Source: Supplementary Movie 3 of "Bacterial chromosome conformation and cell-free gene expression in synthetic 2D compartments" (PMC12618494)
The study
The authors trap E. coli cells in flat microfluidic compartments, lyse them gently on the chip so that their chromosomes stay in the compartment, and examine the chromosomes and their proteins as solutions are exchanged.

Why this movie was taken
It follows chromosomes and the native condensin protein MukB during the change from cell lysis buffer to a cell-free transcription-translation system containing 200 nM SYBR Green I, a DNA dye. Donor cells were E. coli MG1655 mukB-HT, already lysed. Magenta is MukB fused to HaloTag, labelled with a far-red dye before lysis; cyan is SYBR Green I, which arrives with the new solution. Panels: left, both colours merged; middle, cyan; right, magenta. The view is a small region of a large diamond-shaped compartment (100 × 70 × 1.5 µm) holding several chromosomes. Widefield fluorescence, about 5 s between frames; printed clock (h:mm:ss) 0:00:00 to 0:16:30. Scale bar 5 µm.

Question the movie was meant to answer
What happens to the MukB signal and to the shape of the chromosomes during the solution change, and how are the two signals arranged relative to each other?

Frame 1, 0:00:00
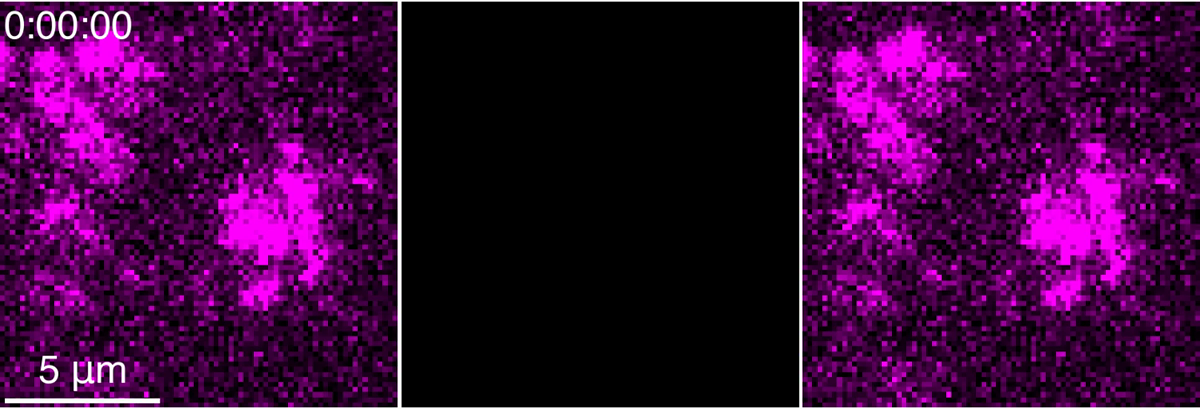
The system is the E. coli chromosome, freed from its cell but confined in a shallow chamber, with some of its native proteins still in place. A 4.6 Mb circular DNA is normally folded into a nucleoid about a micrometre wide by supercoiling, DNA-binding proteins, crowding and condensin. MukB is the SMC subunit of that condensin; with MukE and MukF it entraps DNA and, in other work, uses ATP to organise it into large loops. Lysis removes the envelope and dilutes the cytoplasm, so the DNA can expand. The incoming expression mix should restore ATP, magnesium, polyamines and probably crowding, which could compact the DNA, and could either retain or release MukB.

At the start, MukB-HaloTag is still held in local assemblies long after free protein could have diffused away: one irregular, lobed patch about 3 by 5 µm, a second group beside it, and fainter patches nearby. These are wider than an intact nucleoid, so MukB is probably spread along decondensed chromosomes, although aggregates or debris are not excluded. SYBR Green I gives no signal because it has not arrived, not because DNA is absent. The chromosomes' outlines, and MukB's position within them, therefore cannot yet be judged.

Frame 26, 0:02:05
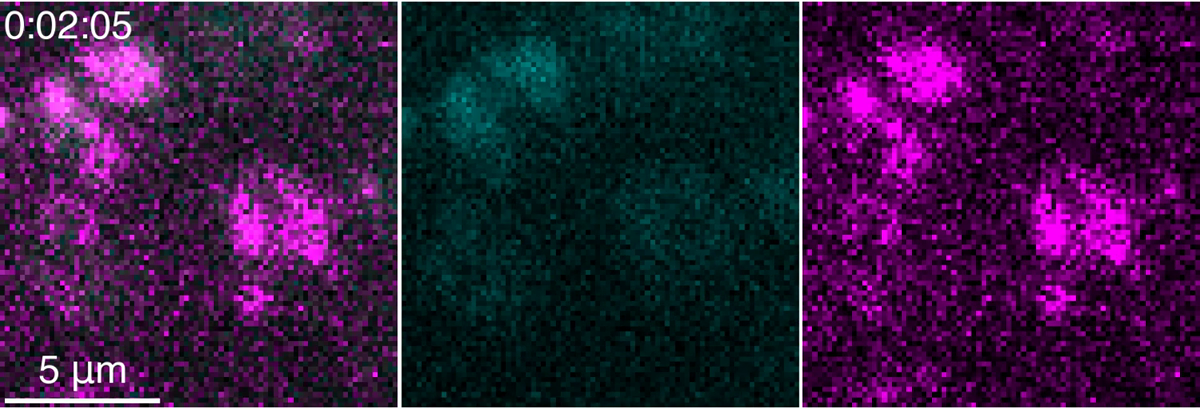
The incoming solution changes the chromosomes as it arrives: MukB signal falls quickly and draws into smaller areas just as SYBR Green I begins to appear. MukB is steady until about 0:35. By 2:05 the large assembly has lost about a third of its signal, along with its outlying lobes, and the remaining signal lies about a tenth closer to its centre. The upper group, a continuous patch at first, separates into a rounded clump and smaller clumps beside it. The rounded clump tightens while keeping its total MukB, which suggests compaction there. Steady bleaching would not start and slow this abruptly. ATP restored by the mix could drive release, since MukB in cells stays bound only about a minute and needs ATP hydrolysis to turn over (PMC9234588); salt, magnesium and crowding could also release MukB or shrink DNA.

SYBR Green I spreads as a haze from about 0:50 and between 1:45 and 2:05 gathers into clouds as it binds DNA. The upper group stains first and most strongly, so its DNA may be denser or nearer the incoming solution. A fainter cloud surrounds the large MukB assembly, which supports MukB being on chromosomes. DNA size before staining remains unseen.

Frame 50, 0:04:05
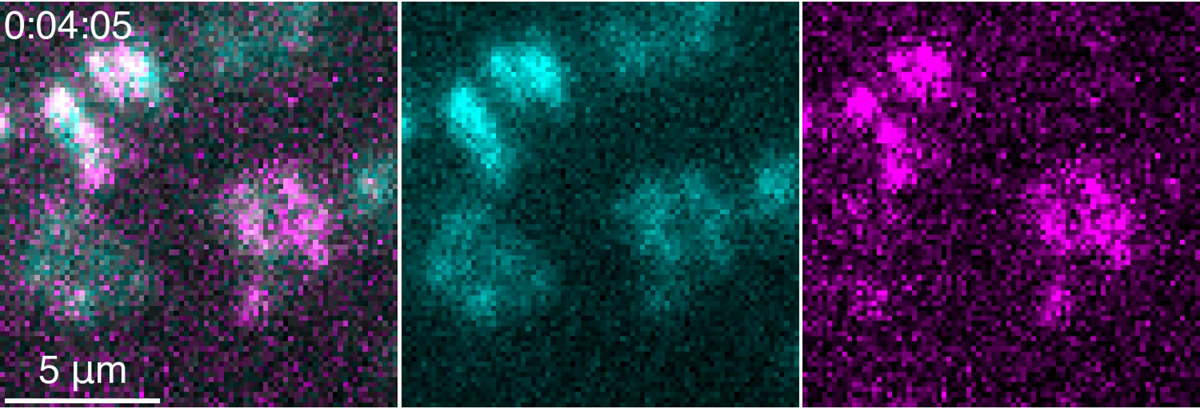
SYBR Green I keeps loading onto the DNA, with steady brightening that reveals chromosomes at very different degrees of expansion. The upper group holds two dense bodies, one rounded and one rod-like, about 1 by 3 µm. The rod may keep the shape of its former cell, but its MukB band narrows slightly over these two minutes, so compaction may have helped form it. The other DNA forms looser clouds about 4 µm across that do not shrink once they can be seen.

The cloud carrying the large MukB assembly already has a dimmer centre, visible from about 2:45 as soon as staining is strong enough. DNA therefore surrounds a poorer core here, and MukB is also weaker over it, although that gap becomes shallow by 4:05. The assembly's small lower patch lies on a tail of the same DNA.

MukB is not in proportion to DNA. The equally broad cloud below the upper group has only faint MukB, with a few weak spots; it had more at the start and lost most of it during the exchange. Chromosomes may thus differ both in the MukB left after lysis and in how easily they lose it. The lower clumps of the upper group lie along the one rod. MukB on the large assembly now dims only slowly.

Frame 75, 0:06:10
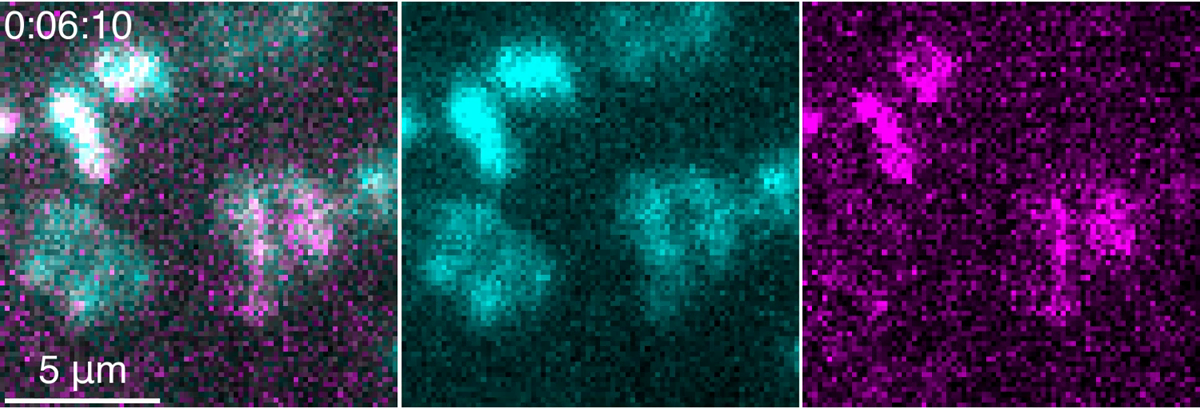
The chromosomes are still taking up SYBR Green I, more slowly now, and the loose ones show clearer internal structure without shrinking. The cloud carrying the large MukB assembly stays about 4 µm wide, and its dim centre, faint around 4:00 to 4:50, is surrounded from about 5:10 by a more continuous band of DNA. The cloud below the upper group looks lobed. Stronger staining makes existing texture easier to see, but the dim centre keeps its place, so it is probably a real feature of how this chromosome lies. Bulk compaction is still not evident.

MukB in the large assembly thins into a strand about 4 µm long, reaching the former lower patch, with a separate patch beside it. The gap between them matches the DNA-poor centre, so MukB probably rides on the DNA as it rearranges. On the tail, MukB has fallen by about a third while the DNA there has not, which suggests local release or movement along the DNA. Elsewhere MukB declines only slightly, by about 5 to 10% on the loose and the dense bodies alike, so tighter packing gives it no clear protection. The rod is now more evenly covered, while its rounded neighbour has MukB over only part of its DNA.

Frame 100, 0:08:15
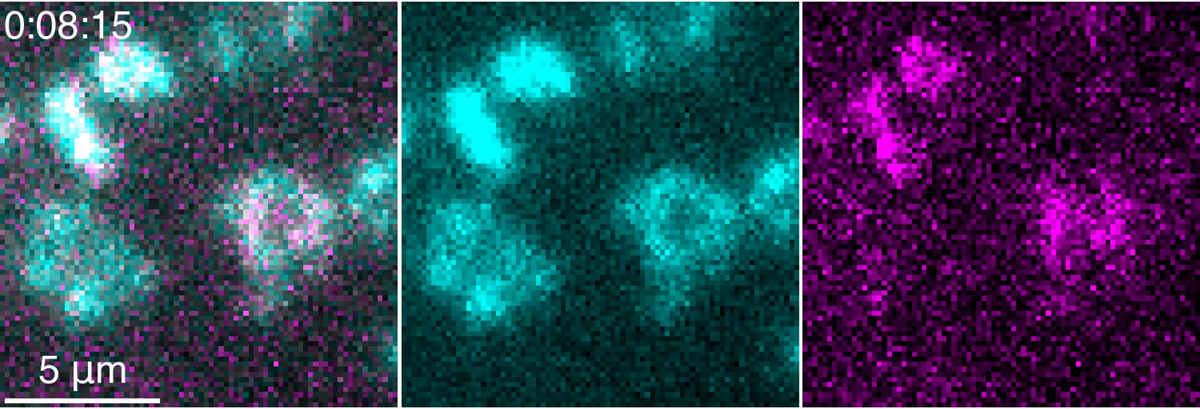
The chromosome carrying the large MukB assembly keeps its ring-like layout without getting clearly smaller. Its dim centre persists through the interval, and by about 7:55 the DNA around it closes into a nearly complete ring with a short tail. In other work, chromosomes in widened E. coli cells take a ring shape that depends on MukBEF (PMC10020239), but an expanded chromosome settling in a shallow chamber could also look like this. The faint DNA near the upper edge gathers into separate clumps by 8:15, which may be early local condensation.

MukB remains mainly on two sides of the ring, with the gap over its DNA-poor centre, so it still follows the DNA. The strand shortens: its lower end separates around 6:30, and MukB on the tail has fallen to about half its 4:05 level by 7:15, then holds weakly to 8:15 while the DNA tail persists. MukB on the ring itself falls much less, so bleaching alone cannot explain the tail; MukB has probably left or moved off part of that segment.

The rod's MukB becomes dimmer and patchy near 8:15 while its DNA stays bright, and its rounded neighbour's MukB fluctuates.

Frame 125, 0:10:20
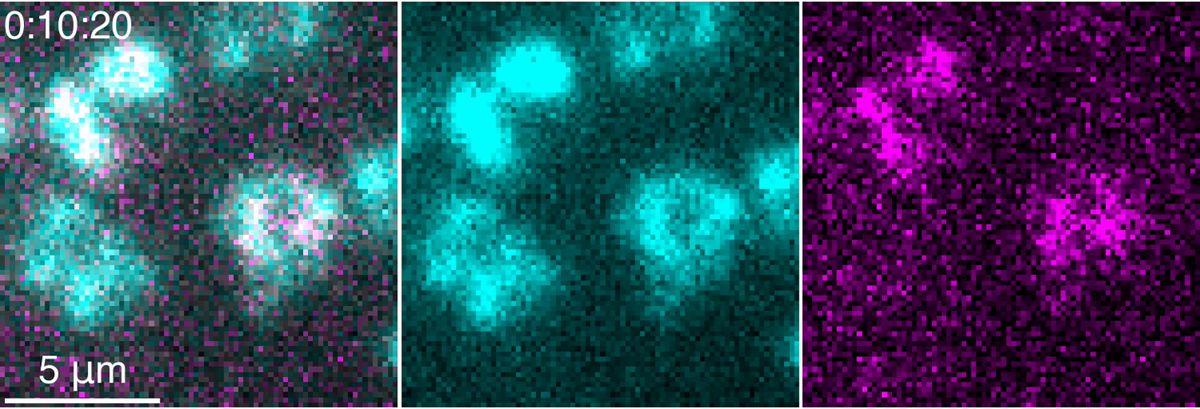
The most expanded chromosomes hold their size while the last compact one that was clearly rod-shaped loosens. From about 8:35 the rod loses its straight edges, becoming broader and bent until its DNA nearly meets the rounded neighbour. Its MukB band widens from about 0.85 to 1.2 µm by 10:00 while MukB on the ring stays sharp, so a general loss of focus does not explain it. Leftover envelope or a persistent nucleoid fold may be giving way, though the rod could also be rotating. The DNA around the ring's dim centre brightens and its tail becomes relatively fainter, so that segment is probably being drawn into the main body or drifting. The ring remains about 4 µm wide, so this is local rearrangement, not bulk compaction.

MukB on the ring-bearing chromosome no longer declines clearly: its patches fluctuate around the ring, still mostly flanking the DNA-poor centre, which suggests a stably bound fraction remains and that bleaching is slow. The rod's MukB becomes diffuse around 8:55 and forms an elongated band again by 10:20, only partly regaining its brightness, so the dimming was partly fluctuation. The lower loose cloud still has little MukB, a few weak spots, despite abundant DNA.

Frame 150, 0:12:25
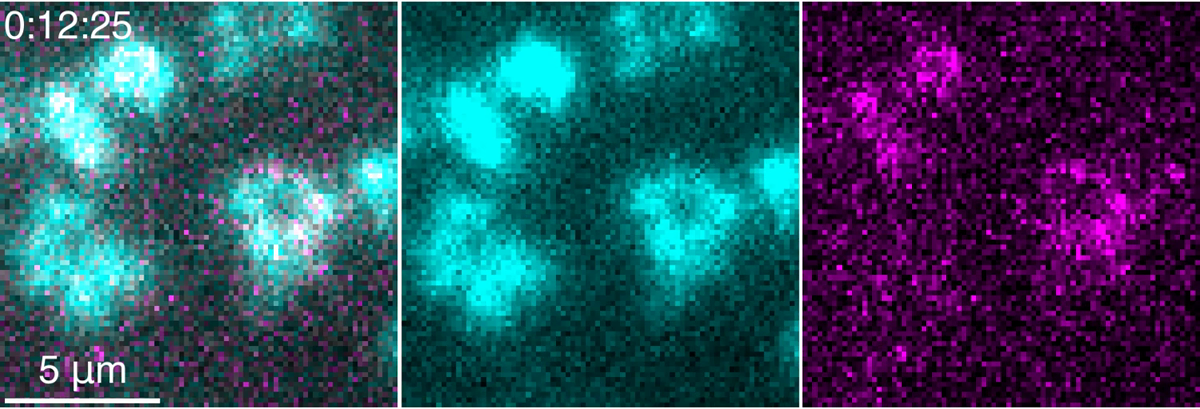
MukB on the ring-bearing chromosome starts to fall again after its earlier steady spell, while the loose chromosomes keep refolding within roughly constant outlines. The steady spell ends at about 10:40, and by 12:25 roughly a sixth of the remaining signal is gone, with more of the loss on one side. MukB partly encircles the dim centre around 11:00 and by 12:25 is spread in a weaker, broken arc with more below the centre. A drop after a plateau fits release or rearrangement better than steady bleaching, although a small change in depth could contribute. MukB is somewhat fainter on the dense bodies too.

The ring-bearing DNA becomes wedge-shaped by about 12:05, as DNA thickens below its dim centre and merges with the base of the tail. The tail keeps its share of the DNA, so it is not clearly being drawn in further, and the width stays near 4 µm. The MukB-poor cloud also develops a notch between two broad lobes; DNA can therefore take on such structure with little detectable MukB.

The rod has straightened again and stands clear of its rounded neighbour, so its bend was reversible. Its MukB band nevertheless stays near 1.25 µm wide, broader than before 8:15, so some of the loosening lasts.

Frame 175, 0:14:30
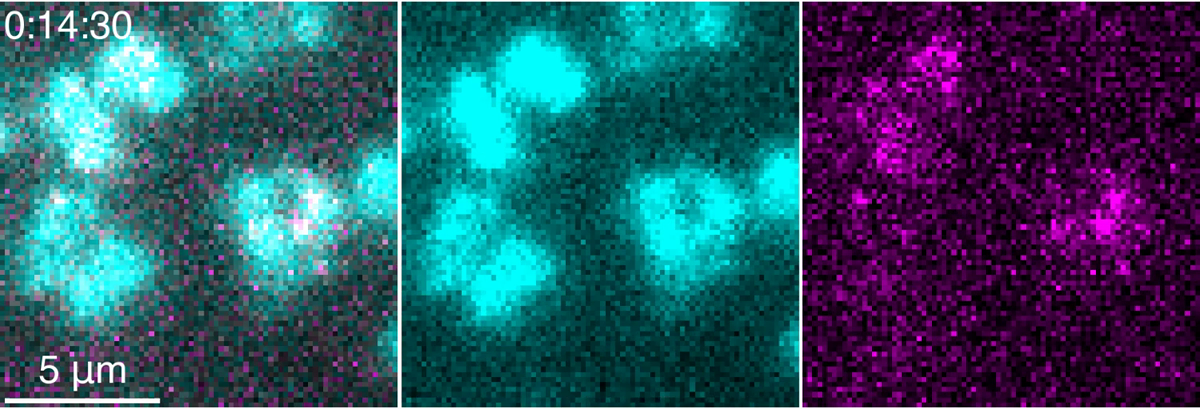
MukB on the ring-bearing chromosome narrows from a broken arc into an uneven distribution that no longer follows DNA abundance. From about 12:45, two clusters roughly 1 µm apart persist on one side of the dim centre, while most of the arc on the opposite side fades although its DNA stays bright. Loss of weakly bound MukB, leaving a more stable fraction, could explain this, as could clustering of MukB or of the DNA it holds. Bleaching alone would not readily change the pattern. Renewed ATP-driven activity is possible but not shown, and the DNA is not clearly denser at the clusters.

That chromosome rounds up around 13:05 to 13:30 with a faint tail, then becomes wedge-shaped again, still 3 to 4 µm wide. The earlier idea that its tail was being drawn in is therefore weakened; this is probably reversible refolding.

The rod and its rounded neighbour meet again, without evidence of joining, and the rounded body lengthens. The rod's MukB becomes more diffuse.

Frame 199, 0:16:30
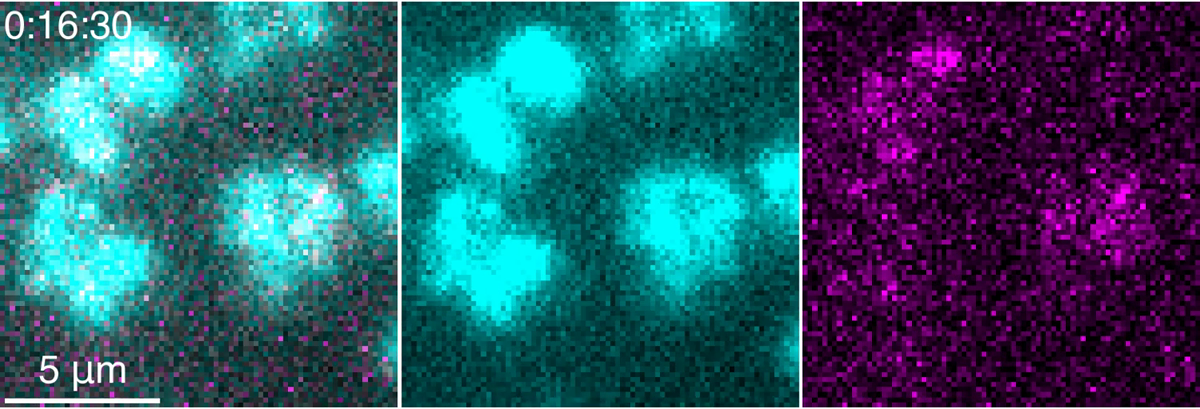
The chromosomes end the solution exchange still expanded, with a reduced but persistent MukB fraction confined to parts of their DNA. On the ring-bearing chromosome, the two MukB clusters are bridged into a streak about 2 µm long by 15:10 and show as separate, weaker spots again near the end, with a smaller spot below them. Clusters and asymmetry therefore both last, on the same side of the DNA-poor centre. On the rounded body, MukB is concentrated toward one edge while DNA fills the whole body. Stably bound MukB on a mobile DNA scaffold would explain both, though dim MukB may be going undetected.

The rod bends and blurs between about 15:15 and 15:55, then recovers by 16:10. All the DNA softens at once, so a focus shift contributes. MukB spots on the ring and on the rounded body stay sharp, however, while the rod's MukB spreads out, so the rod itself probably also tilts or loosens. Its MukB band is narrower again at 16:30, though still broader than early on, so its diffuse phases need not mean release.

The loose chromosomes remain about 4 µm wide: dye loading, local refolding and declining MukB signal occurred without bulk compaction of the stained DNA.

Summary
E. coli chromosomes freed by lysis but confined in a shallow compartment keep some of their native condensin, MukB, while the solution around them changes. MukB-HaloTag sits in steady local assemblies until about 0:35. As the new solution arrives, the large assembly loses about a third of its MukB by 2:05 and draws in slightly, and the upper group separates into tighter bodies. SYBR Green I then stains DNA around these assemblies, so MukB is probably chromosome-bound. By 4:05 a dense rod and a rounded body lie near looser clouds about 4 µm wide. DNA brightens to the end, which mainly reports dye loading. The loose chromosomes refold within fairly constant outlines; one surrounds a dimmer centre from about 2:45, most ring-like near 7:55, becomes wedge-shaped by 12:05, and looks partly filled in by 16:30, when saturation and focus also hide the centre. MukB on its tail halves by about 7:15. After a plateau to about 10:40, MukB fades further, mainly on one side. The movie shows neither transcription nor translation, nor whether MukB is active.

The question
The movie answers this partly. MukB declines in steps but persists in patches on DNA (0:00:00, 4:05, 16:30). The fast fall between 0:35 and 2:05, the tail's loss by 7:15 and the one-sided fading from about 12:00 are too abrupt or too local for bleaching alone, so release or movement probably contributes; slow bleaching may explain the rest. ATP in the mix could drive release, but nothing here reports ATP. DNA before about 1:45 is unseen, yet the tightening of MukB in that time suggests a modest early compaction. After staining, chromosomes rearrange locally without bulk compaction (4:05, 8:15, 12:25, 16:30). The signals overlap but are not proportional: MukB occupies parts of the DNA, flanks the dim centre at 8:15, lies to one side at 16:30, and is scarce on one broad cloud. Widefield blur and noise prevent finer localisation.

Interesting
1. Two loose chromosomes have similar widths but very different MukB signals, including at 4:05. Retained MukB may therefore not set their expansion. The MukB-poor one had more signal at the start and lost most of it during the exchange, so the difference is not only a matter of lysis. Its cause is uncertain. Quantify MukB per DNA across many chromosomes and compare with cells lacking MukB.

2. MukB stays on one side of the ring-bearing chromosome, largely undimmed from about 12:00 to 15:45, while the other side fades by about a third by 13:30. This could mark a stably bound, perhaps region-specific fraction: in widened cells MukBEF lies toward the origin and away from the terminus of a ring-shaped chromosome (PMC10020239). I am fairly sure of the asymmetry, not of its cause. Label ori and ter, and compare ATP-hydrolysis mutants and ATP-free solution, with bleaching controls.

3. The rod tightens early and loosens later: its MukB band narrows to about 0.85 µm by 8:00, spreads to about 1.5 µm around 14:00, and is near 1.2 µm at 16:30, while MukB on the ring stays sharp. It may be an incompletely released nucleoid that slowly swells. Confidence is moderate, because tilting could also widen it, and its DNA is saturated. Label the envelope, image in three dimensions, and vary the dye, since SYBR Green I intercalates and such binding lengthens and unwinds DNA (PMC8136779).

